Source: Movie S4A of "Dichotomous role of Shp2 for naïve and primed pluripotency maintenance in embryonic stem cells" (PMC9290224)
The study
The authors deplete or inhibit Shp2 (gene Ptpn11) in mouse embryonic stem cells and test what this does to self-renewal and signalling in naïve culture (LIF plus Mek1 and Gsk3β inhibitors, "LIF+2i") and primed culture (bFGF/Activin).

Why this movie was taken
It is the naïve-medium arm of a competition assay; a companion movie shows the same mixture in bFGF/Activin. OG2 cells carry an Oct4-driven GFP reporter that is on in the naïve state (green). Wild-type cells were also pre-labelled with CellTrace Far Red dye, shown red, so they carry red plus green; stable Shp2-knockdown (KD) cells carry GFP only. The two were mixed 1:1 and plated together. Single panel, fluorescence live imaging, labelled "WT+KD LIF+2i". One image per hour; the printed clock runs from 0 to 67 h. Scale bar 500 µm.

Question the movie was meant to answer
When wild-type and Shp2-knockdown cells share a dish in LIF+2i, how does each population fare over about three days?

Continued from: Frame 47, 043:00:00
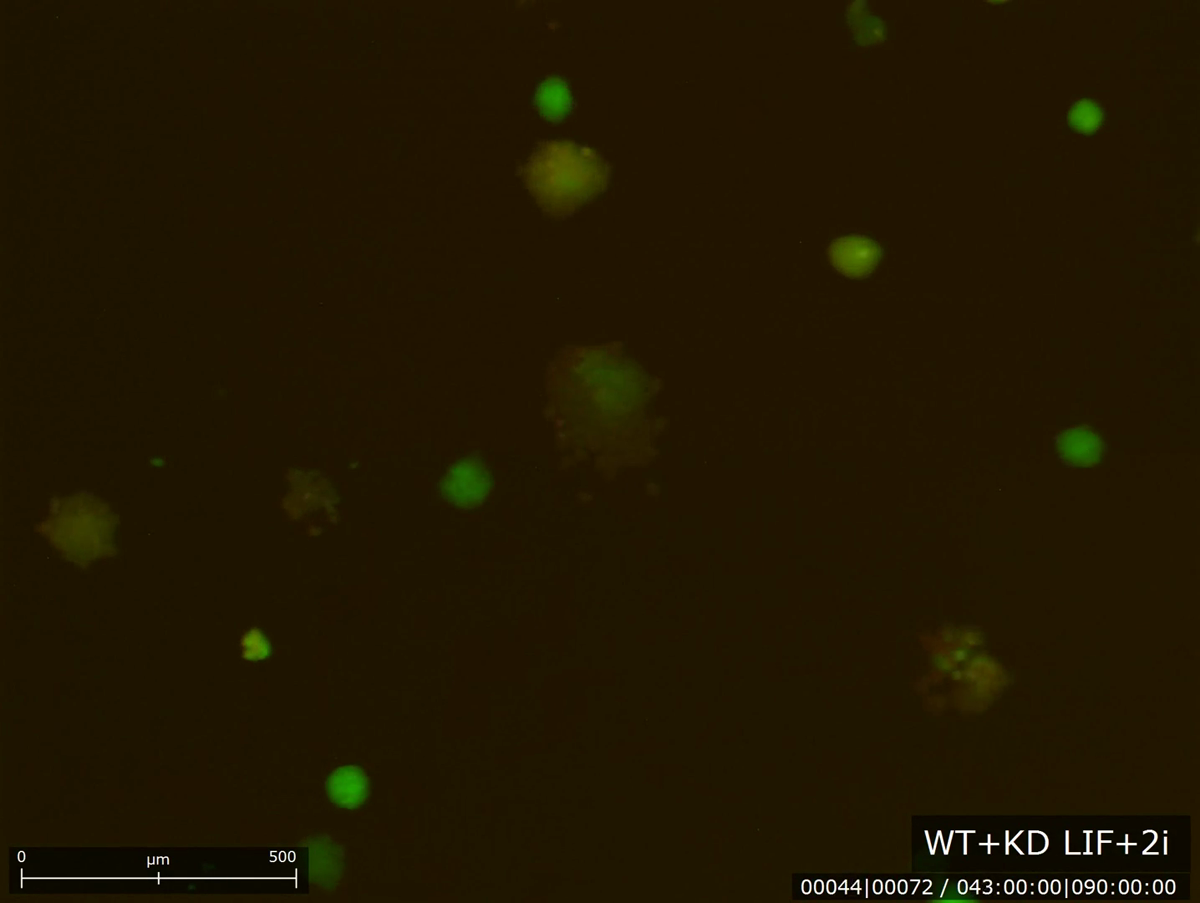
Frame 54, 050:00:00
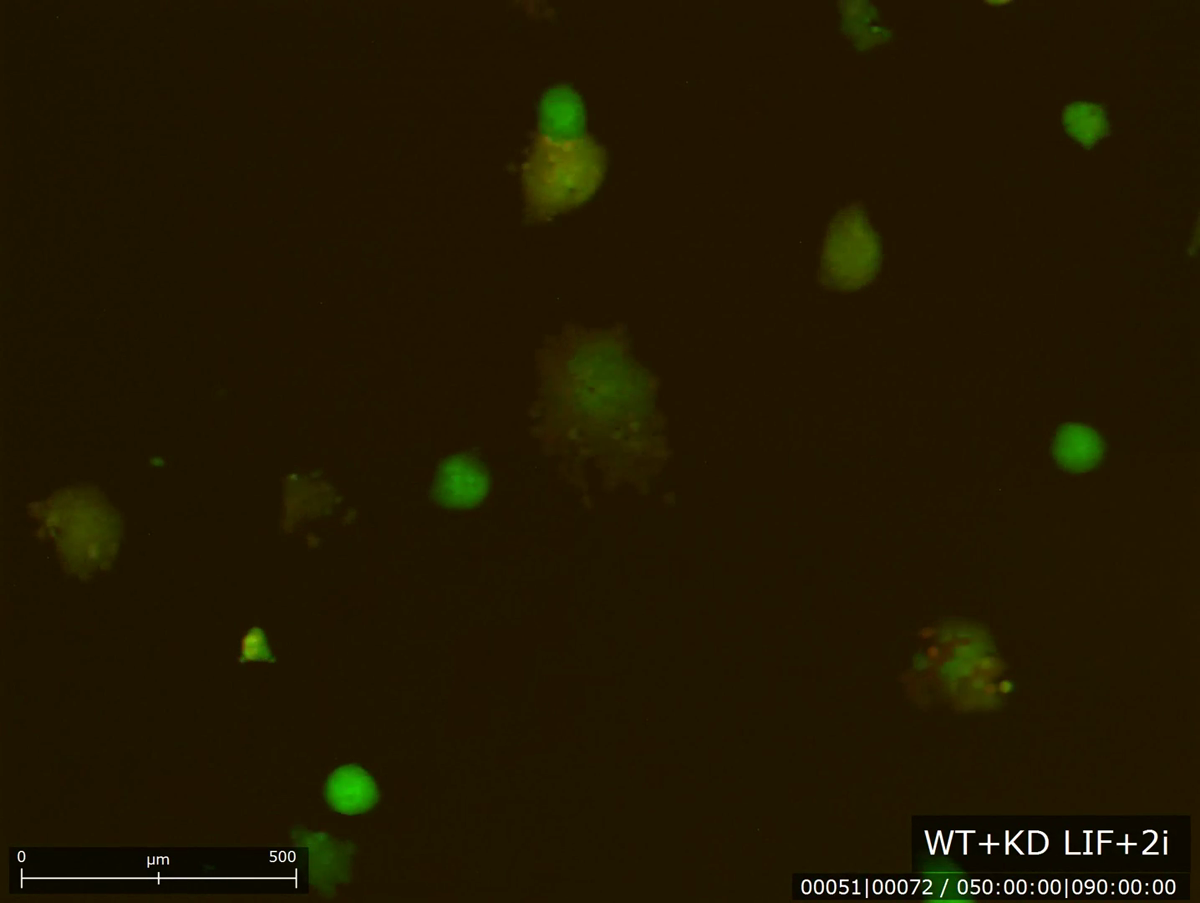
A presumed knockdown colony and the top wild-type colony have come into contact. Growth and drift narrowed their gap from about 30 µm at 43 h to 20 µm by 45–47 h; at 48 h the wild-type edge puts out a small lobe that bridges the rest, and the contact broadens by 49 h. The knockdown colony then moves about 8 µm/h toward its partner and flattens against it, so the two probably adhere and pull, perhaps through E-cadherin. The boundary stays sharp, with no visible mixing or loss on either side.

Isolated knockdown colonies keep expanding modestly, from about 80–95 to 95–105 µm, with strong Oct4-GFP. The top wild-type colony gains little width and draws out a tail opposite the contact. The double-labelled colony to its right lengthens from about 95 to 150 µm, mostly after 46 h; its signal per area dims while its total GFP still rises, so cells are flattening and spreading as well as multiplying.

In the right-hand wild-type patch, a GFP-positive core is cohesive by 47 h beside GFP-poor cells that keep CellTrace. Several of those round up at 49–50 h, which may be division or early death. The GFP-bright cluster, CellTrace-positive since the start, barely grows, so it is probably a wild-type group with few divisions.

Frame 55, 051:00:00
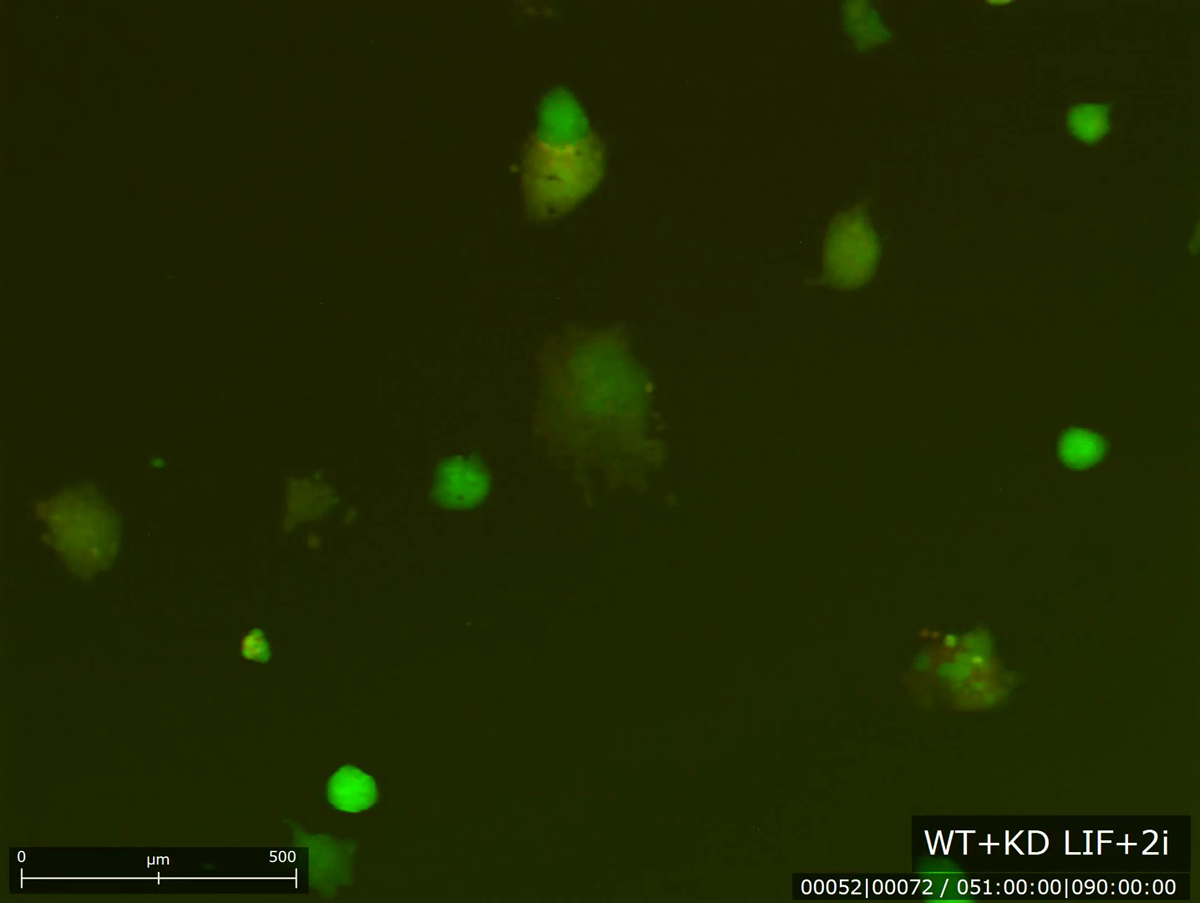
The touching knockdown and top wild-type colonies stay in contact without visible mixing or loss. The knockdown colony tapers away from its neighbour and its base bulges slightly into the wild-type side, as expected if contact tension is reshaping both cohesive masses. CellTrace-rich specks line the boundary on the wild-type side; they were there at 50 h, so they are not evidence of new killing. Small dark gaps in the wild-type colony are clearer and could be intercellular spaces or vacuoles.

In the central group, the small rounded bodies among the spread cells largely disappear into a smoother sheet, which favours respreading after rounding, though a few specks remain at its edge and some debris may have washed away. The right-hand double-labelled colony extends thin protrusions, so it is still remodelling its adhesion.

Several isolated knockdown colonies look smaller and brighter within this one hour, but their total GFP changes by no more than about 15% and the whole background rises too. Refocusing, perhaps with a medium change as the similar rise at 24 h suggests, explains this better than a jump in Oct4 activity or contraction. CellTrace in the main wild-type colonies is essentially unchanged, and neither genotype gains ground.

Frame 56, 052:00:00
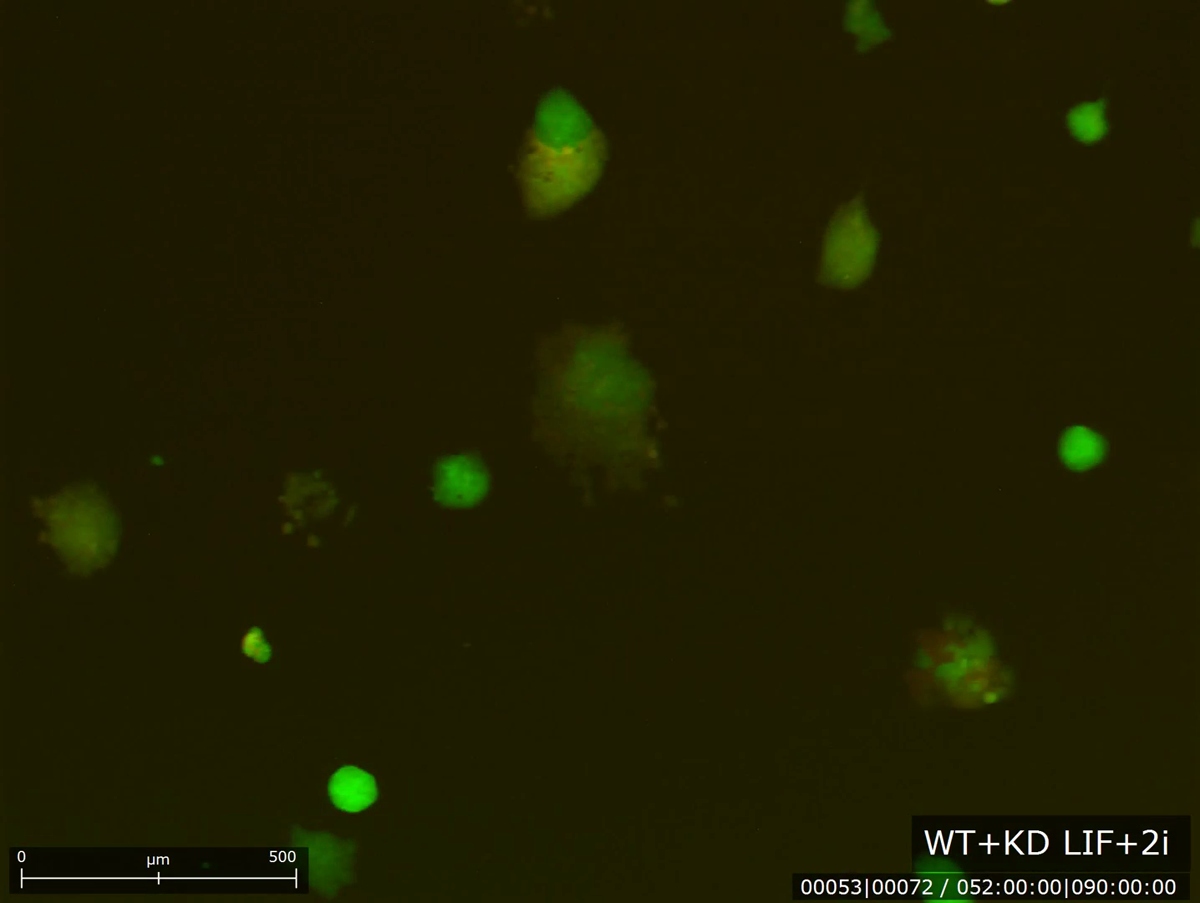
Cell contacts loosen abruptly in the small wild-type group left of centre: its angular, continuous patch becomes a loose cluster of rounded bodies, roughly 10–20 µm each, within an hour. Near-synchronous mitotic rounding is possible, as this lineage has rounded and respread before, but its weak GFP gain and earlier gaps make apoptotic blebbing at least as likely; respreading would decide.

At the knockdown–wild-type contact, the knockdown colony becomes a broader-based cone, still tapering to its free tip, and seats deeper into its neighbour, whose flanks now curve up around it. Surface tension between two cohesive masses would do this without killing, and the border stays sharp. The double-labelled colony to the right withdraws its lower protrusion but keeps its upper point, so it is still exchanging anchorage sites.

In the right-hand wild-type patch, bright bodies that stood out at the edge at 51 h have merged back into a smooth GFP-poor area while another rounds up on the opposite side, as asynchronous rounding and respreading would produce. Isolated knockdown colonies stay compact and GFP-positive, barely changing size, so the loosening is local rather than a population-wide shift.

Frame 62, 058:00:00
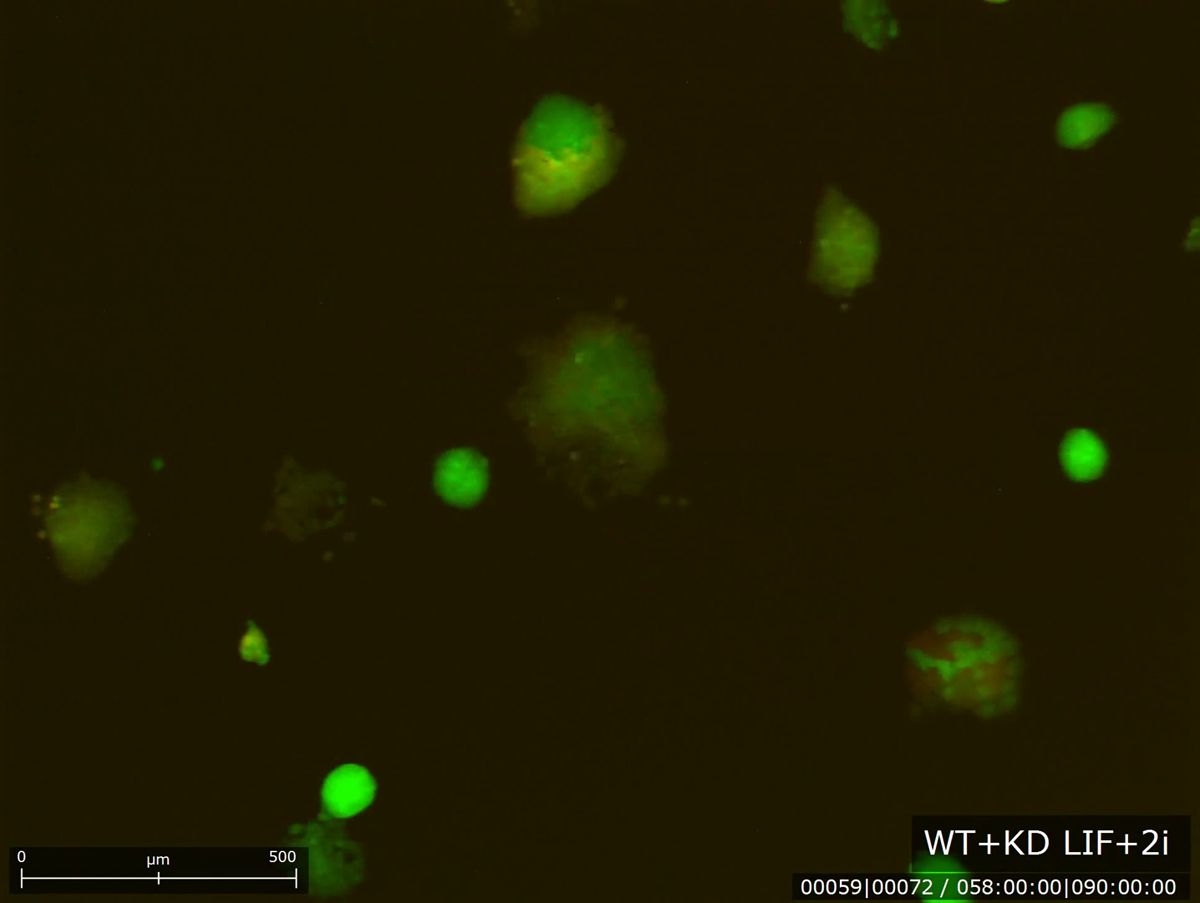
Cell contacts re-form in the wild-type groups that had been rounding up. Left of centre, the rounded bodies of 52 h flatten into a dim, gappy patch by 57–58 h; this favours mitotic rounding and respreading for at least some cells, though small outlying bodies may be dead. The right-hand patch consolidates into a rounded mass about 200 µm wide. Its branching GFP-rich core lies beside smooth, GFP-poor areas with similar CellTrace, so these look like living wild-type cells with lower Oct4-GFP rather than cells dying in place.

The top wild-type colony widens from about 150 to 185 µm and wraps further around the knockdown colony. Their border becomes jagged but both persist, as cohesive growth and tension could explain without killing.

Isolated, unlabelled knockdown colonies stay compact and widen little, yet their total Oct4-GFP rises about 1.4-fold in 6 h, matching the main wild-type colonies, so they are probably thickening rather than stalling. A flatter GFP-only colony at the bottom edge becomes granular and gappy, so loosening, mitotic or apoptotic, is not specific to wild-type cells. A flat top-edge colony does the same, but its faint CellTrace leaves its origin uncertain.

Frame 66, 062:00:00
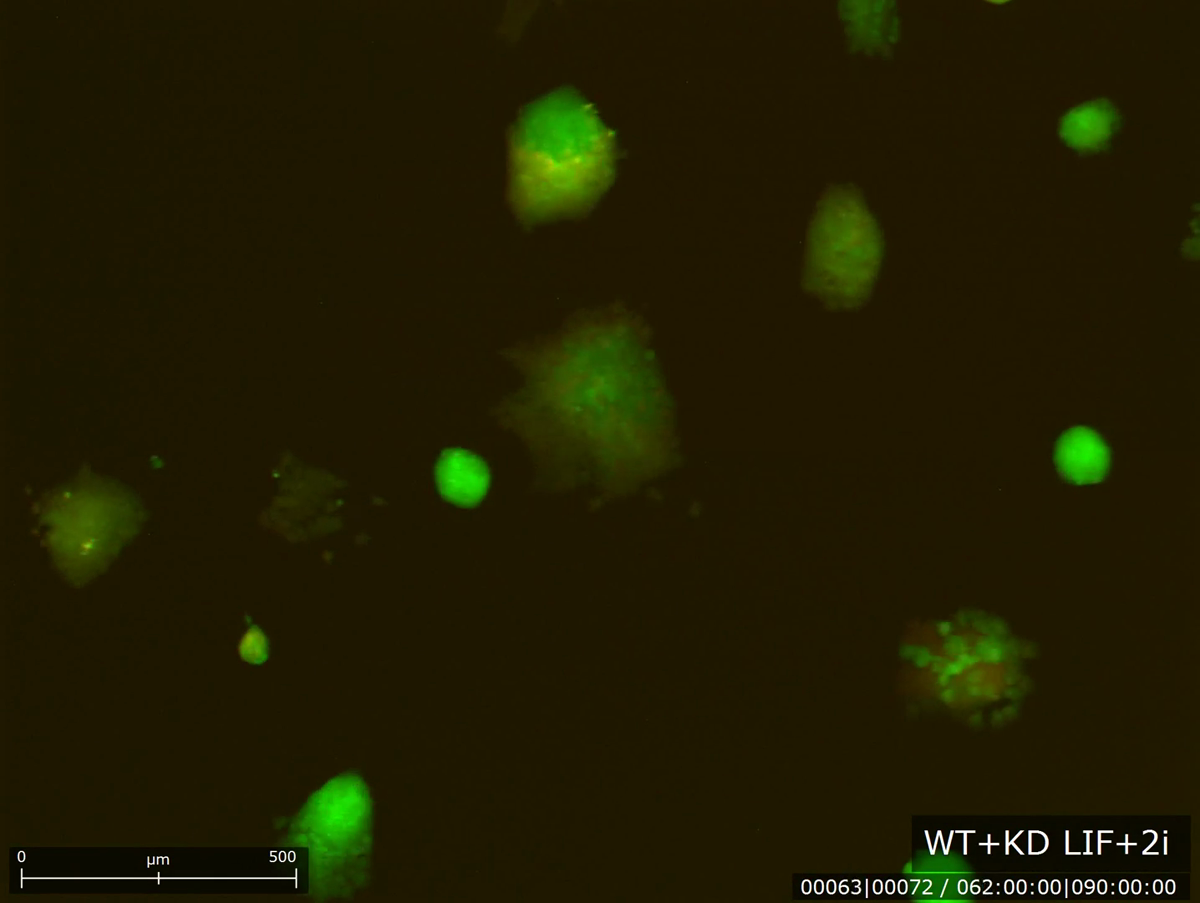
Two presumed knockdown colonies at the bottom edge are joining into one mass. The compact, GFP-bright colony touches its flatter, gappy neighbour at 58–59 h and is drawn into a tapered shape by 62 h, as tension and probably E-cadherin adhesion would do. The neighbour smooths out meanwhile, so its gaps at 58 h look like reversible loosening, perhaps mitotic. With the same label on both sides, any mixing cannot be judged.

The right-hand wild-type patch loosens from 60 h along its outer side into many rounded, GFP-positive bodies, while its centre stays joined. Clustered mitoses or early death both fit; persisting GFP shows that many cells have not lysed.

The central sheet closes gaps seen at 59 h and extends pointed edges, consistent with respreading. In the mixed colony, both partners persist as it lengthens from roughly 215 to 235 µm, giving no sign of elimination. Total Oct4-GFP rises by about 30% in 4 h in the two isolated, clearly unlabelled knockdown colonies and in the main wild-type colonies alike, even where a knockdown dome hardly widens. The near-static GFP-bright cluster gains under 10%, so this rise reflects growth rather than brighter imaging.

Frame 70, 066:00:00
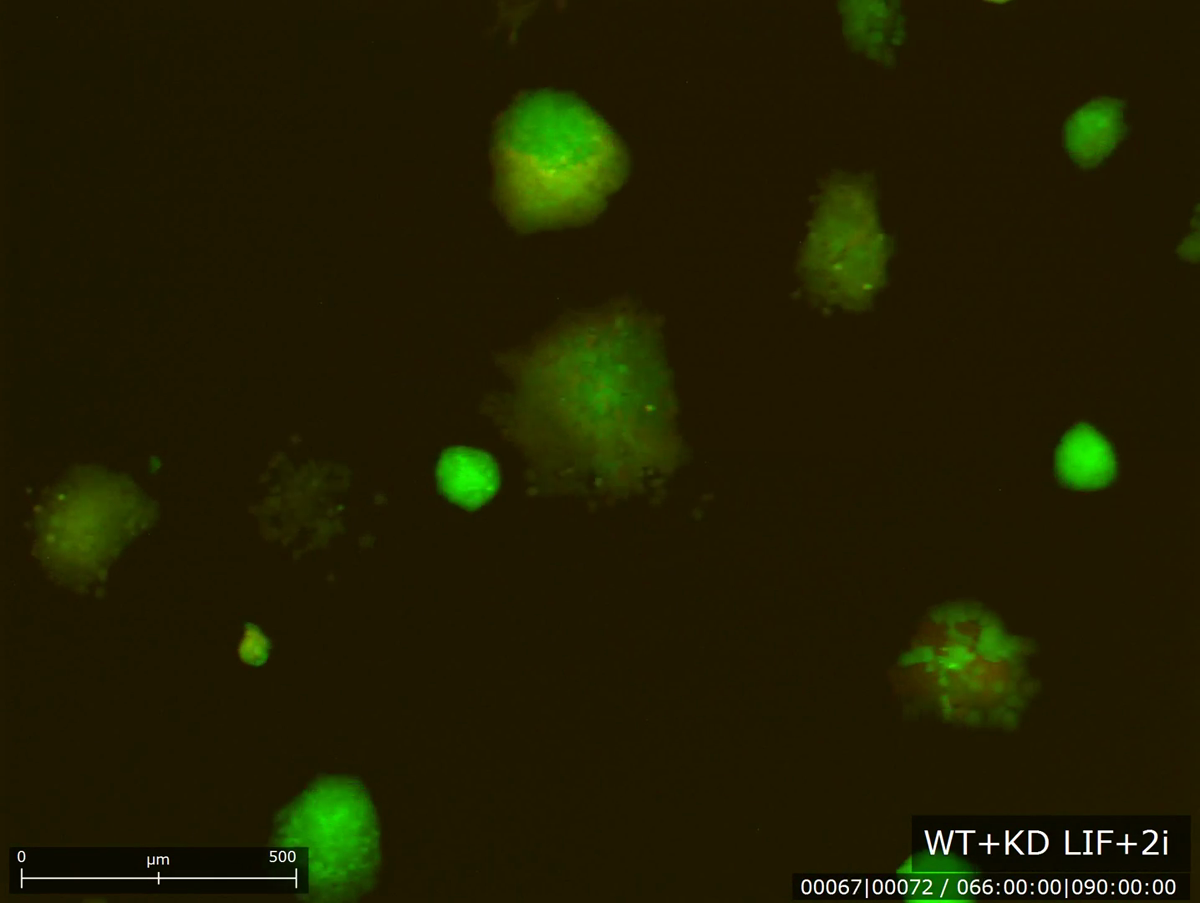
Naïve colonies of both genotypes are still growing and cohering near the end of the movie. The two bottom-edge knockdown colonies have merged into one rounded mass: the sharp border of 59–62 h is gone, leaving a bright core that grades into a dimmer rim, as E-cadherin adhesion and tissue tension would produce. Isolated knockdown colonies swell from about 100–105 to 115–120 µm without losing GFP per area, so they are growing and not merely flattening, although their edges turn from round to faceted. Their total GFP rises by about a quarter in 4 h, as in the main wild-type colonies.

In the mixed colony, both partners widen together, from roughly 190 to 235 µm, and their border stays distinct, so prolonged contact has not eliminated either.

The right-hand wild-type patch's rounded bodies flatten into joined, GFP-positive bands by 66 h, which favours mitotic rounding over death for many cells. The central sheet's lower margin and the double-labelled upper-right colony instead shed contacts from about 65 h, forming small bodies and gaps; this may be mitosis or early apoptosis.

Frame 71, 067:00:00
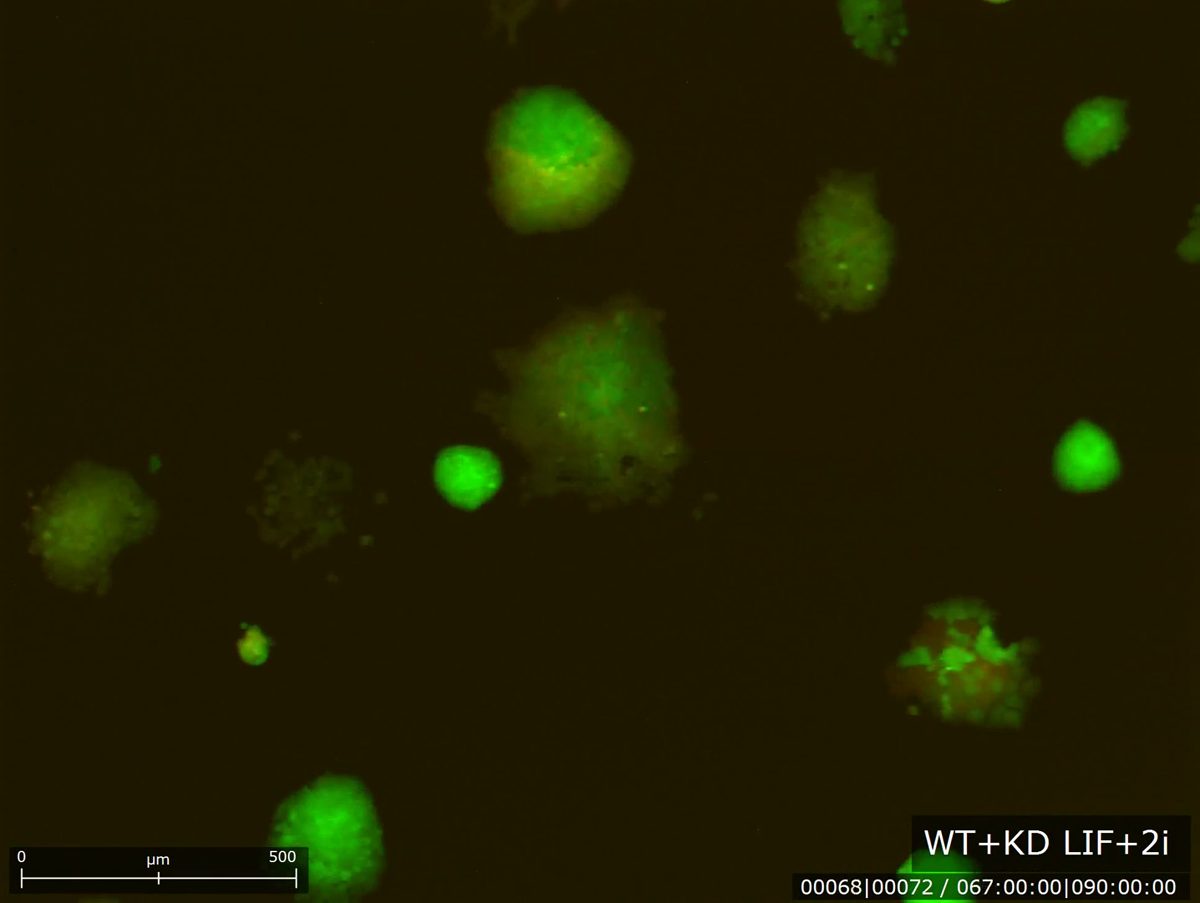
Cells at the lower margin of the central sheet re-form contacts within the hour: most small gaps and rounded bodies give way to a continuous layer, leaving one main hole about 25 µm wide. The double-labelled upper-right colony also smooths and broadens, though small gaps persist near its base. This favours mitotic rounding and respreading over the early apoptosis I considered at 66 h, with some cell loss possible at the hole.

In the right-hand wild-type patch, GFP-positive cells draw into thicker bands while a notch opens at the edge, so cohesion there remains uneven. The mixed colony widens slightly with its border intact.

By 67 h, both populations have persisted and grown, and presumed knockdown colonies remain compact and strongly Oct4-GFP-positive. That fits Mek1 inhibition making Shp2 largely dispensable for naïve self-renewal, although pathway activity was not measured. Dye dilution is unlikely to have swapped the labels: the main GFP-only colonies lacked CellTrace from 0 h, and most wild-type colonies still show it per area at 67 h. Incomplete starting label remains possible, as in the upper-right GFP-bright colony, whose core shows faint CellTrace.

